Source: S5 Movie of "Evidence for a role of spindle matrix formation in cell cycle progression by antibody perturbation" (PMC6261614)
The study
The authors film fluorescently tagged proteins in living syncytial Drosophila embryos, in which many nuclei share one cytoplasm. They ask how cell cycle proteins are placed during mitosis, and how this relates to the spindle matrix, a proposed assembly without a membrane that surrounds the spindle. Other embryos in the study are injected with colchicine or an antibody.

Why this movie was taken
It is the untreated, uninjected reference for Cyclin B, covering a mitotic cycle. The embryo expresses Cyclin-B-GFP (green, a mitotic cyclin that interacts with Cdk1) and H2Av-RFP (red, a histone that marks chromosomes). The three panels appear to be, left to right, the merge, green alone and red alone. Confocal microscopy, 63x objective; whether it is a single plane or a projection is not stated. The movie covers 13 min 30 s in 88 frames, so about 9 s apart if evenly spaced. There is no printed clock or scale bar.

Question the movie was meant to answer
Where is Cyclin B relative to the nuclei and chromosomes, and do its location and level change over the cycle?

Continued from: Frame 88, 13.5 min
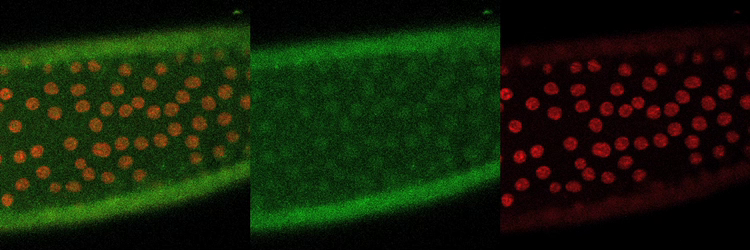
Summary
Nuclei in this syncytial embryo share cytoplasm, yet Cyclin B, the activator of Cdk1, is positioned and removed locally around each one. At 0 min, interphase nuclei are about 1.6 times as bright in Cyclin B as the cytoplasm. To 5.3 min the chromosomes condense while the nuclei swell, Cyclin B rises in both compartments, and nuclear loading speeds up and marks the rim. From about 5.7 to 8.1 min a prometaphase wave crosses the embryo: domains taper into spindle shapes, with Cyclin B in the spindle region, at probable centrosomes and over the chromosomes. Anaphase follows from about 8.4 to 10.7 min, starting at the same end. Spindle Cyclin B falls in that order, probably through APC/C-driven destruction, and the cytoplasm follows within about a minute. From 11 min chromatin loosens and nuclei regain Cyclin B in the same order while flow carries them toward the leading end. By 13.5 min closely spaced interphase nuclei are all faintly enriched again.

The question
The movie answers location, timing and relative level clearly, mechanism only partly. Cyclin B is nuclear but mostly off chromatin before division (0 to 5.3 min), and gathers at the nuclear rim at 5.3 min. It then stays at nearly twice the cytoplasmic level in spindle regions, at probable poles and over chromosomes (6.5 to 8.1 min). About half the spindle excess is gone when chromosomes part. The cytoplasmic signal rises by more than half until about 9 min, then falls by over 40% at the leading end and somewhat less at the far end, back to about its starting level, in a wave; the embryo margin loses only about a tenth, so bleaching or focus is a poor explanation. Nuclear import resumes from about 11.0 min (leading end) to 12 min (far end). Companion movies show Cyclin B still concentrated after a 70 kDa dextran has entered the nuclei, and in the nuclear region after colchicine, so neither a sealed envelope nor microtubule binding alone explains retention. That is compatible with a spindle matrix, though membrane remnants or chromatin-associated binding could contribute.

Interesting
1. Cyclin B is lost in two steps: from spindles before and during sister separation, mostly further at the poles than at the centre, with midzone patches outlasting separation; then from the cytoplasm, about 0.7 to 1.1 min later. I am confident of the order, less of the mechanism, since some spindle Cyclin B may be released before it is destroyed. Tracking each spindle, with a non-degradable Cyclin B and a tubulin marker, would test this.

2. Mitotic entry, anaphase, cytoplasmic Cyclin B loss, telophase and nuclear import all progress from the same end, and a flow toward that end builds from about 9.3 min, slows first at the leading end and then recoils. The waves are clear; a link between falling Cdk1 activity and cortical contraction is a guess. A Cdk1 sensor imaged with a myosin marker, and then Rho or myosin inhibition, would test it.

3. Two touching domains lose their seam at 6.8 min and their chromosome groups divide slightly out of step; later, daughters of two neighbouring spindles elsewhere meet at about 11.0 min and come to look like one oval nucleus with about 1.7 times the usual H2Av. Spindle and nuclear fusion are likely, but overlap in depth is possible. Z-stacks with envelope and centrosome markers would decide.

